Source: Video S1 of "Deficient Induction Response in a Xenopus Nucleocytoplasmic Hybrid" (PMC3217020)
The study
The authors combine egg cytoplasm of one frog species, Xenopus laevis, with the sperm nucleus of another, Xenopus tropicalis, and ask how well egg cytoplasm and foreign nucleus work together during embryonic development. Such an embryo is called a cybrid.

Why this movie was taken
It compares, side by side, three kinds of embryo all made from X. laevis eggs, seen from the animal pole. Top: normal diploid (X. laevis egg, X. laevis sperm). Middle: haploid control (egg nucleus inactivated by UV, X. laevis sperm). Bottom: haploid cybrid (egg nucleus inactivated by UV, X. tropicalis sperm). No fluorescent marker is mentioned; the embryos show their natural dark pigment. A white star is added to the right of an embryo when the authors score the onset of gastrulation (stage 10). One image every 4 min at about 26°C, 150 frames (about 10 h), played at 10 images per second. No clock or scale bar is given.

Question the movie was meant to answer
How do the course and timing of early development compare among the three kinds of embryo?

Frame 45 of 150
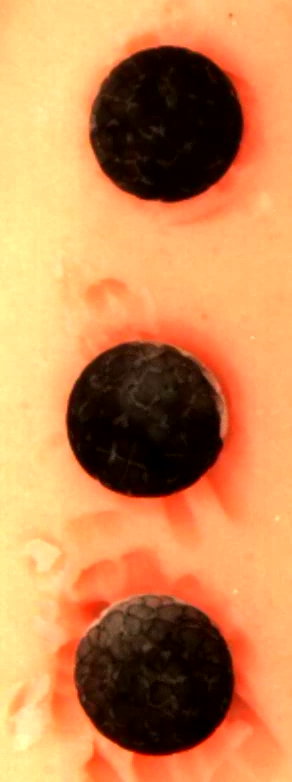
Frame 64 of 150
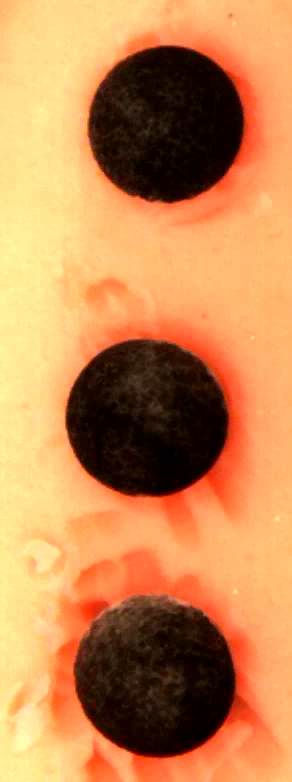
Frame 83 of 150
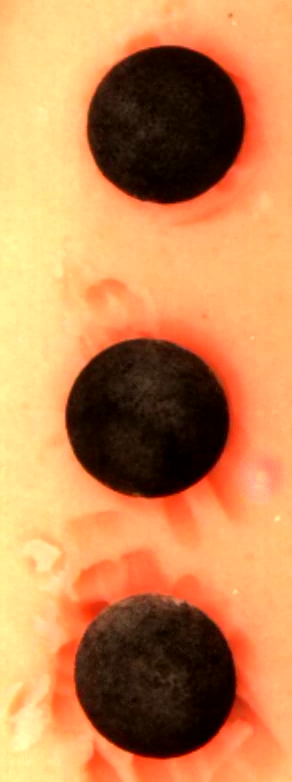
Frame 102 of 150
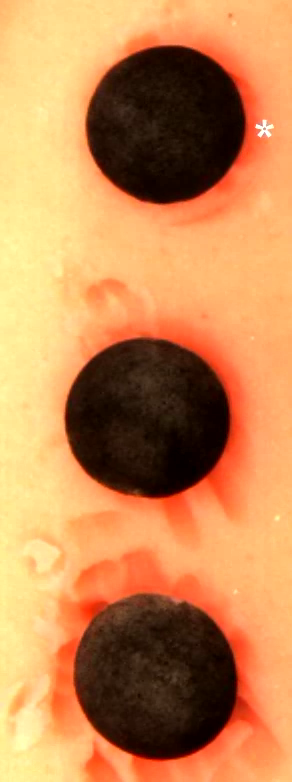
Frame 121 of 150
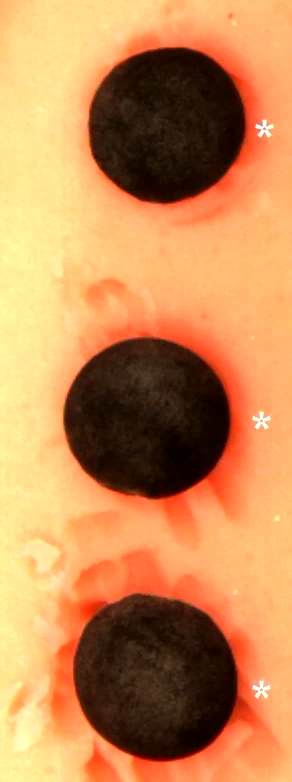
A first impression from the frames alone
Most of the haploids' gastrulation lag is added after the rapid cycles end. Seen: both haploids are starred 52 min after the diploid, but were only about 13-19 min behind at the twelfth division. All three slow at about the same division. Inference: the remaining 33-39 min arises between cycle slowing and bottle-cell formation, without an obvious extra rapid cycle. Zygotic products may accumulate more slowly from one genome copy, or egg UV may damage maternal components needed later. The diploid also looks slightly smaller at the start, so cytoplasmic volume is another possible contributor.

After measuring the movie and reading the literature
Haploid frog embryos' gastrulation lag grows late
In this movie the two frog embryos with one genome copy were about 10-25 minutes behind the normal embryo at the twelfth division but 52 minutes behind when gastrulation was scored, a late-arising delay that the source paper already implies and links to about one extra cell division.

Frog eggs divide rapidly about twelve times before their cycles lengthen and, later, the embryo gastrulates. The first reader saw haploids nearly on time when the rapid divisions end but almost an hour late at gastrulation.

What could not be tested comes first. The movie has one diploid, one haploid and one cybrid. No nuclei can be counted, and no UV-treated diploid is filmed, so cause is untested. The fourteenth division, which would reveal an extra haploid division, cannot be read: its peak beats later noise in 6 of 72 analysis settings in the haploid and 34 of 72 in the diploid.

What is seen is narrower. Both single-genome embryos are starred 52 min after the diploid. The movie file refreshes every seventh frame, giving false rhythm, so I timed divisions from furrow contrast with that removed. Across 72 settings the haploid lags 16-24 min at the twelfth division and 16-20 min at the thirteenth; the cybrid lags 8-16 and 8-20 min. Thus more than half of the lag, about 28-36 min in the haploid, arises later, in 2 of 2 embryos. The claim that all slow at the same division is not confirmed. The next cycle lengthens 1.40-fold in the diploid (range 1.27-1.56) but 1.09-fold in the haploid (0.92-1.27); the cybrid is unreadable. Stars mark embryo-wide movement, not bottle cells.

Several measurements did not help the account. Surface activity falls 10 frames later in the haploid by one criterion but 1 frame by another. An apparent match between diploid division 13 and haploid division 14 failed the noise check. In Video S2 the one scored cybrid starts 9 frames after the haploids, and the detector gives about 68 min rather than 50. S2 does repeat the late haploid gastrulation, in 2 of 2 haploids against one scorable diploid, but starts too late to show when it builds up.

The source paper already contains the essentials. It says haploid frogs gastrulate about one division late, that sperm-irradiated haploids behave identically, and, in the Fig 3 legend, that haploids and cybrids took about 4 h instead of 3 h between stages 8.5 and 10.25. That places the delay late. Jevtic and Levy report cycle lengthening at cleavage 12 in both ploidies, slightly greater in diploids, as seen here. Egg volume differs by 7-8%, worth about a tenth of a cycle (inference).

An extra, already slow division remains the likeliest cause because published work says so; slower zygotic accumulation fits these pixels equally well. What is left as new is only a division-by-division timetable for three embryos.

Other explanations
1. Slower build-up of zygotic products from one genome copy, no extra division: about 25%. For: haploids have lower zygotic transcripts at 4.5 hpf and both ploidies lengthen at cleavage 12 (PMC5554259). Against: the one-division rule quoted in the source. Not separable in this movie, and both may act.
2. Egg UV damage: about 6% for the late lag. Against: sperm-UV haploids reported identical, though only as unpublished data. It could add to the early offset and the slightly longer haploid cycles (about 22 against 20 min); PMC5554259 saw similar first-cleavage times in sperm-UV haploids. No UV-treated diploid is filmed.
3. Egg size: about 2%. 7-8% volume is about 0.1 cycle, 2-3 min (inference).
4. Star placement or a chance difference among single embryos: about 2% for the whole late lag. Video S2 repeats the delay by another criterion, but scoring could shift it by several frames, and an automatic motion-onset test failed.

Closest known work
PMC3217020 (source, passages and figures opened): states the delay, the one-division rule, and in the Fig 3 legend about an hour extra between stages 8.5 and 10.25. Same: late placement of the delay. Differs: no division-by-division timing.
PMC5554259 (Jevtic and Levy 2017, passages opened): time-lapse of diploid and sperm-UV haploid X. laevis; both lengthen at cleavage 12, 'to a slightly greater extent in diploids'. Same direction as 1.40 against 1.09 here. Differs: 21 C, three embryos per condition, no gastrulation lag in the passages read.
PMC13079308 (review, passages opened): ratio control of genome activation; no lag budget.
PMC13144160 (passages opened): division block during gastrulation; not ploidy.
Kobayakawa and Kubota 1981, seen only as a reference, not read.
LEFT AS NEW: only the timing by division for three embryos.

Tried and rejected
Raw frame differences: 7-frame codec rhythm. Surface activity ending at 72 and 85, a 13-frame match to the stars: not robust, 72 / 82 / 75 at half-fall and 86 / 87 / 90 at 75% fall. Division-14 alignment: failed the noise check. Texture ratio as cell size: codec- and pigment-dependent. Optical-flow onset: threshold met from the first tested frame in all three. The earlier estimate of 6-12 min cybrid lag at divisions 10-12 was widened to 4-16 min after a check.

